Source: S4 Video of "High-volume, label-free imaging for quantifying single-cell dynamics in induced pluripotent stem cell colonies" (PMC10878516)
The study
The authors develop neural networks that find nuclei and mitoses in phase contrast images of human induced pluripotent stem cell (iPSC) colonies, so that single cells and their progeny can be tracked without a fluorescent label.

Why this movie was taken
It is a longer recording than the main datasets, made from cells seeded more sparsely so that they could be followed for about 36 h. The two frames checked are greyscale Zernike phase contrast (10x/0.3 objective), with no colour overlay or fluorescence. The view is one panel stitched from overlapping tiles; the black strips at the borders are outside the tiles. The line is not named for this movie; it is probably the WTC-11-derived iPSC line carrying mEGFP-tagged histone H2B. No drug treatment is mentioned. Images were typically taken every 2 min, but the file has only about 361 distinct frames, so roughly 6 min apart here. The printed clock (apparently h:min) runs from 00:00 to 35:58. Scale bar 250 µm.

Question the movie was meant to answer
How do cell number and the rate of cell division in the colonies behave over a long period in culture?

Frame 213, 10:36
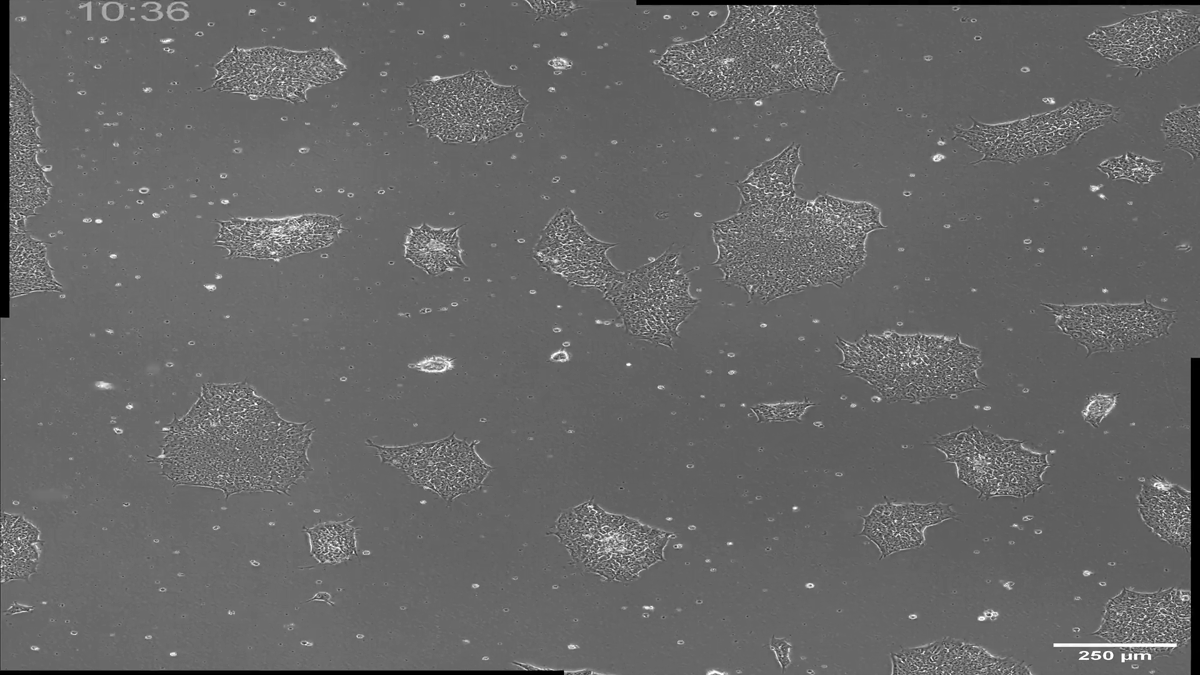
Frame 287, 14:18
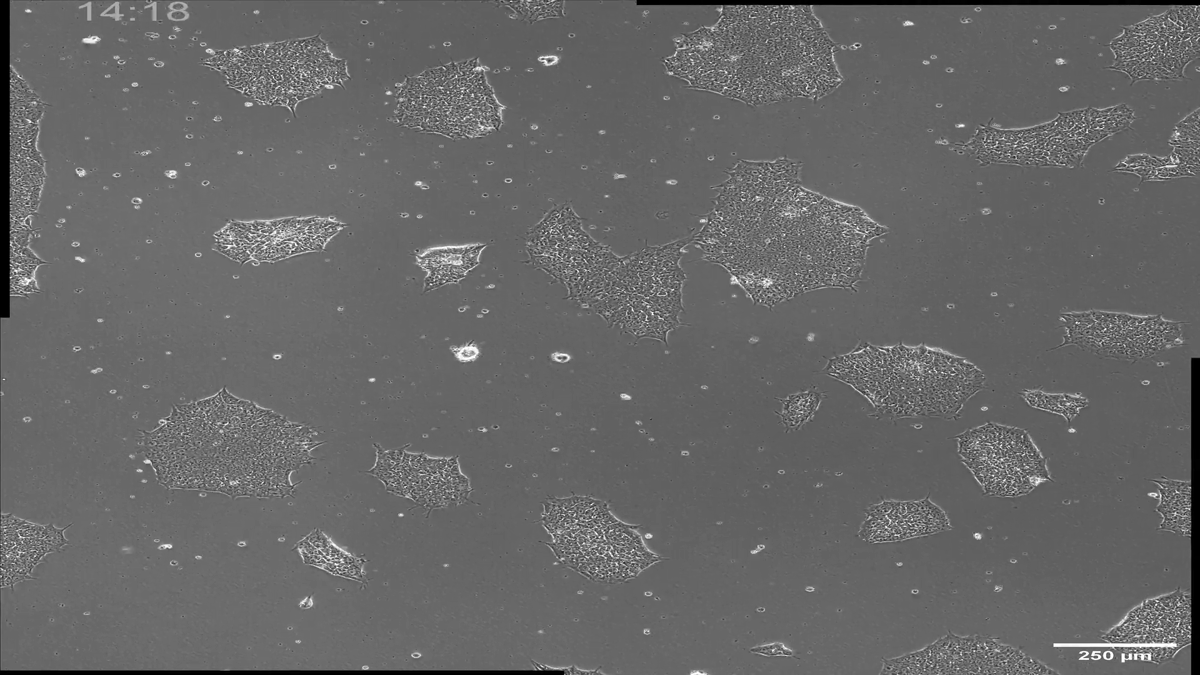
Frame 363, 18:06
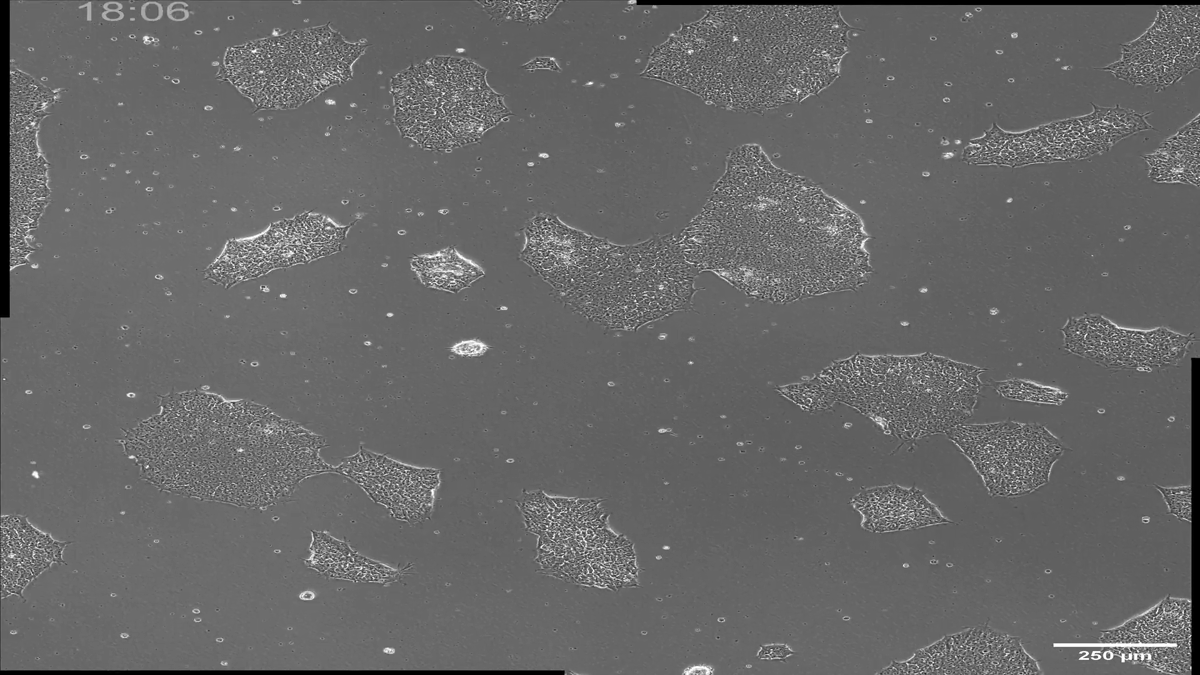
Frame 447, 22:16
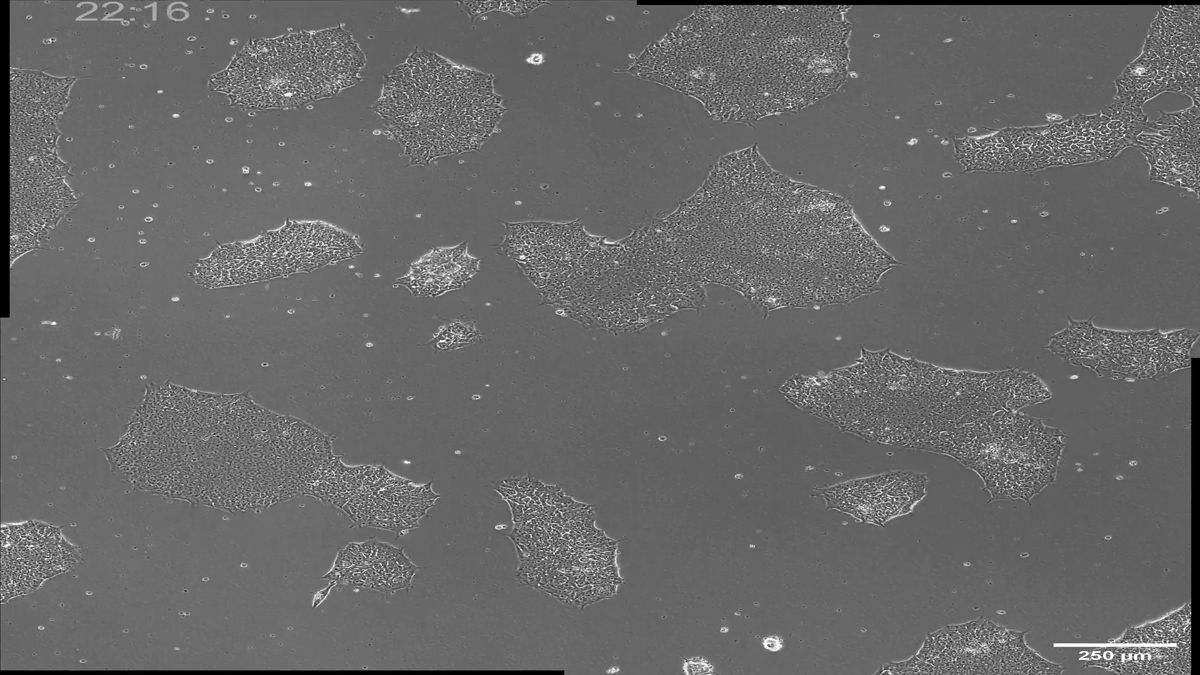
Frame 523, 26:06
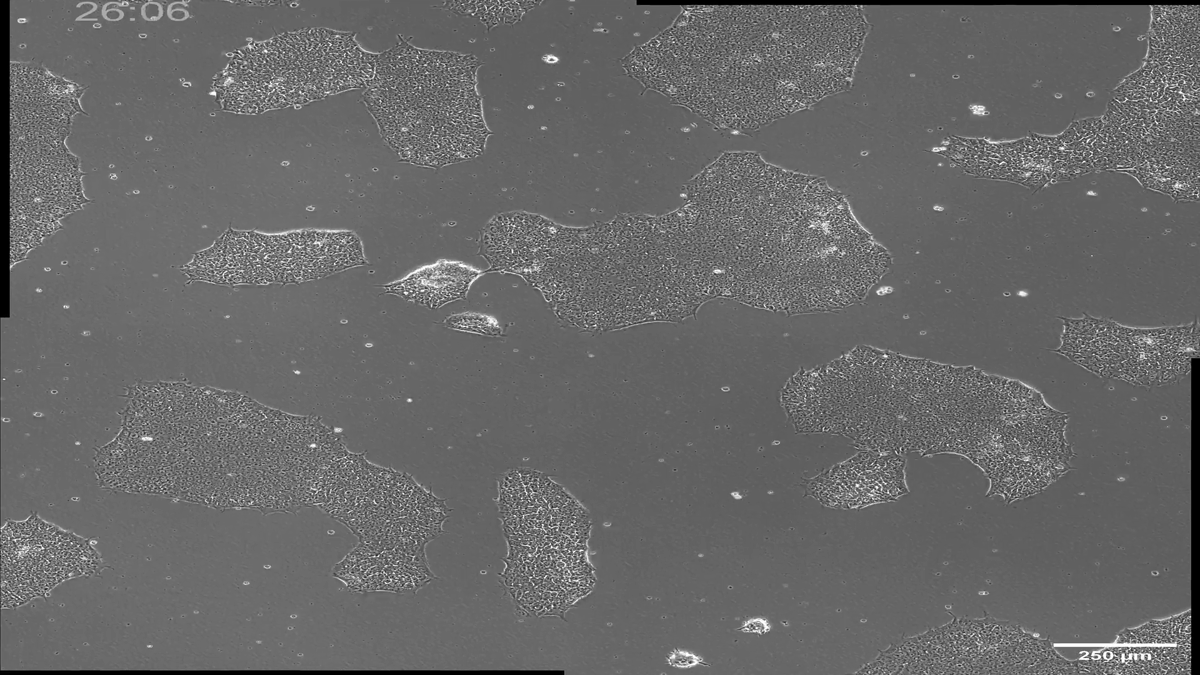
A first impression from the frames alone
Whole colonies may migrate as polarised units: thick bright rear, plain front, body elongated across the direction of travel. The frames show the lower free-standing colony crossing the substrate toward the lower-left sheet. By eye, its leading edge advances about 160 µm between about 10:10 and 31:48. From 23:36 to 29:28 its far edge also retracts (about 70 µm), so this is translocation and not only expansion. The retracting edge stays bright and scalloped while the leading edge is plain. After correcting the stretched display, the colony is strongly elongated across its path. The isolated left colony keeps a bright upper edge, drifts away from that side and is also wider across its path. Front-rear polarity is known in migrating groups of cells; a thick contractile rear in spontaneously moving iPSC colonies is my inference. The notes treat bright margins only as local contraction. One upper-left colony has a bright upper edge near 10:36 without obvious motion, and bright edges often face the same way, so optical shading is a real rival.

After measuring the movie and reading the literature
Stem-cell colonies tend to leave bright edges behind
Sheets of human stem cells drift across the dish over many hours, and their brightest edge tends to lie on the trailing, retracting side, a statistical tendency that is clear for past motion and weaker for predicting future motion.

Two things first. Nothing in this film labels actin, myosin or force, so a contractile rear is untested; and elongation across the direction of travel, true of the lower colony, is not a rule: 12 of 20 colonies in S4 lean that way and S2 leans the other.

What is seen is colonies crawling. Between 10 and 30.5 h the lower colony's left edge gained 165 µm, its right edge gave up about 200 µm, and its centre moved 183 µm left with persistence 0.77. Its area more than doubled, so growth alone cannot explain the lost ground. The dish did not shift: particles settled on it moved by 0.1 µm/h or less in the median, against about 7 µm/h for colonies. Its right margin was brighter than its left in 12 of 12 sampled frames. The left colony had the brighter upper edge in 6 of 7 samples and moved about 90 µm down.

To ask whether this extends beyond chosen examples I measured rim brightness and edge motion for every trackable colony, after correcting the stretched display. A first version found nearly no prediction, but it missed visible bright arcs and was replaced. With the corrected version, the bright side opposed past 2 h velocity in 29 of 31 colonies and next 2 h velocity in 27 of 31. Bright edges do favour the upper right, as do debris halos, so the feared shading exists; removing it did not weaken the link. In S2, an independent recording, the tendency is weaker: 7 of 10 colonies for past and 8 of 10 for next 2 h, gone at 4 h ahead, and its very brightest edge points do not fit.

The polarity interpretation is partly supported. The bright side adds a little to prediction beyond current velocity, persists for hours, and a brighter rear goes with a faster front. It also holds in isolated colonies, strongly for the past (8 of 8) but weakly for the future (7 of 8, cosine -0.18), where a stricter subset included zero. A simpler reading, in which retracting edges thicken and unequal edges shift the centre, explains much of it.

The source figures from this movie show counts, mitosis rate and interdivision times only. Whole-colony migration was already known, as were contractile colony rims. Left as new, within six searches, is the link between a bright rim and the direction of travel. Imaging myosin and traction while relaxing the bright rim would decide whether it drives motion.

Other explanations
1. Purely local edge cycles without colony-level polarity: a retracting edge thickens and brightens, and the centroid shifts as bookkeeping. The best live rival, about 45%, and compatible with the description above. For it: past association exceeds future association. Against it: persistence, prediction beyond past velocity, and the rear-brightness to front-advance link.

2. Optical shading or fixed camera direction. Real but insufficient, about 5-7% as sole cause. Rim brightness has a 5.7 grey-level dipole toward the upper right and debris halos lean the same way (NE 22 v SW 13). Removing it leaves the effect in S4 and S2.

3. Stage or stitching drift. Excluded by settled particles in S4; about 1%. Not checked in S2.

4. Attraction to neighbours. Not supported: velocity-to-neighbour cosine 0.07 (CI -0.09 to 0.27), bright side-to-neighbour cosine -0.15 (CI -0.30 to 0.03). A specific pull of the lower-left sheet on the lower colony is not excluded. About 10%.

5. Segmentation bias from halos. Pushing bright edges outward would make past displacement positive, the opposite of what S4 shows, but it could inflate the future edge association; centroid velocities agree. About 10% as a major contributor to the future effect.

6. Growth alone. Excluded for the lower colony, whose rear retracted about 200 µm while its area rose 2.3-fold.

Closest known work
Nearest opened: PMC11595361 (selected passages). Tracks whole human pluripotent stem cell colonies, including on mTeSR1/Matrigel, and reports speed, persistence, velocity autocorrelation and diffusion type. Same: colonies move as wholes with limited persistence, so whole-colony migration is already known. Left as new: the bright rim lies on the trailing side and modestly predicts motion; no rim polarity in the passages read.

PMC10064534 (opened, selected passages): F-actin and phospho-myosin enriched at iPSC colony edges, collective migration after barrier removal. Differs: confined colony, no free translocation with a rear.

Not opened, abstract or its opening only: PMC4585749 (stronger myosin activity and traction at hESC colony edges); PMC6802214 (actin ring and cornerstone adhesions round hPSC colonies); PMC12822358 (neural crest clusters moving toward SDF-1 by rear contraction of supracellular cables; chemotaxis, different cells); PMC7850623 (spontaneous elongation of epithelial colonies).

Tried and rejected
First rim measurement: almost no prediction of future motion (cosine -0.04, 15 of 30 colonies) and a weak past link (-0.18, 23 of 30). Discarded because an overlay showed the contour well outside the visible edge, missing bright arcs plain to the eye. A second mask was pulled outward by bright halos. The final band-passed mask scored the bright margins of both named colonies as high on overlay. The mask was changed after seeing a null, so S2 is the fairer test, and it is weaker.

First S2 run was spoiled by the white movie border (camera-corrected cosine near zero) and was replaced by a check with the border masked.

Rejected: stage drift; neighbour attraction as the general driver; crosswise elongation as a rule.

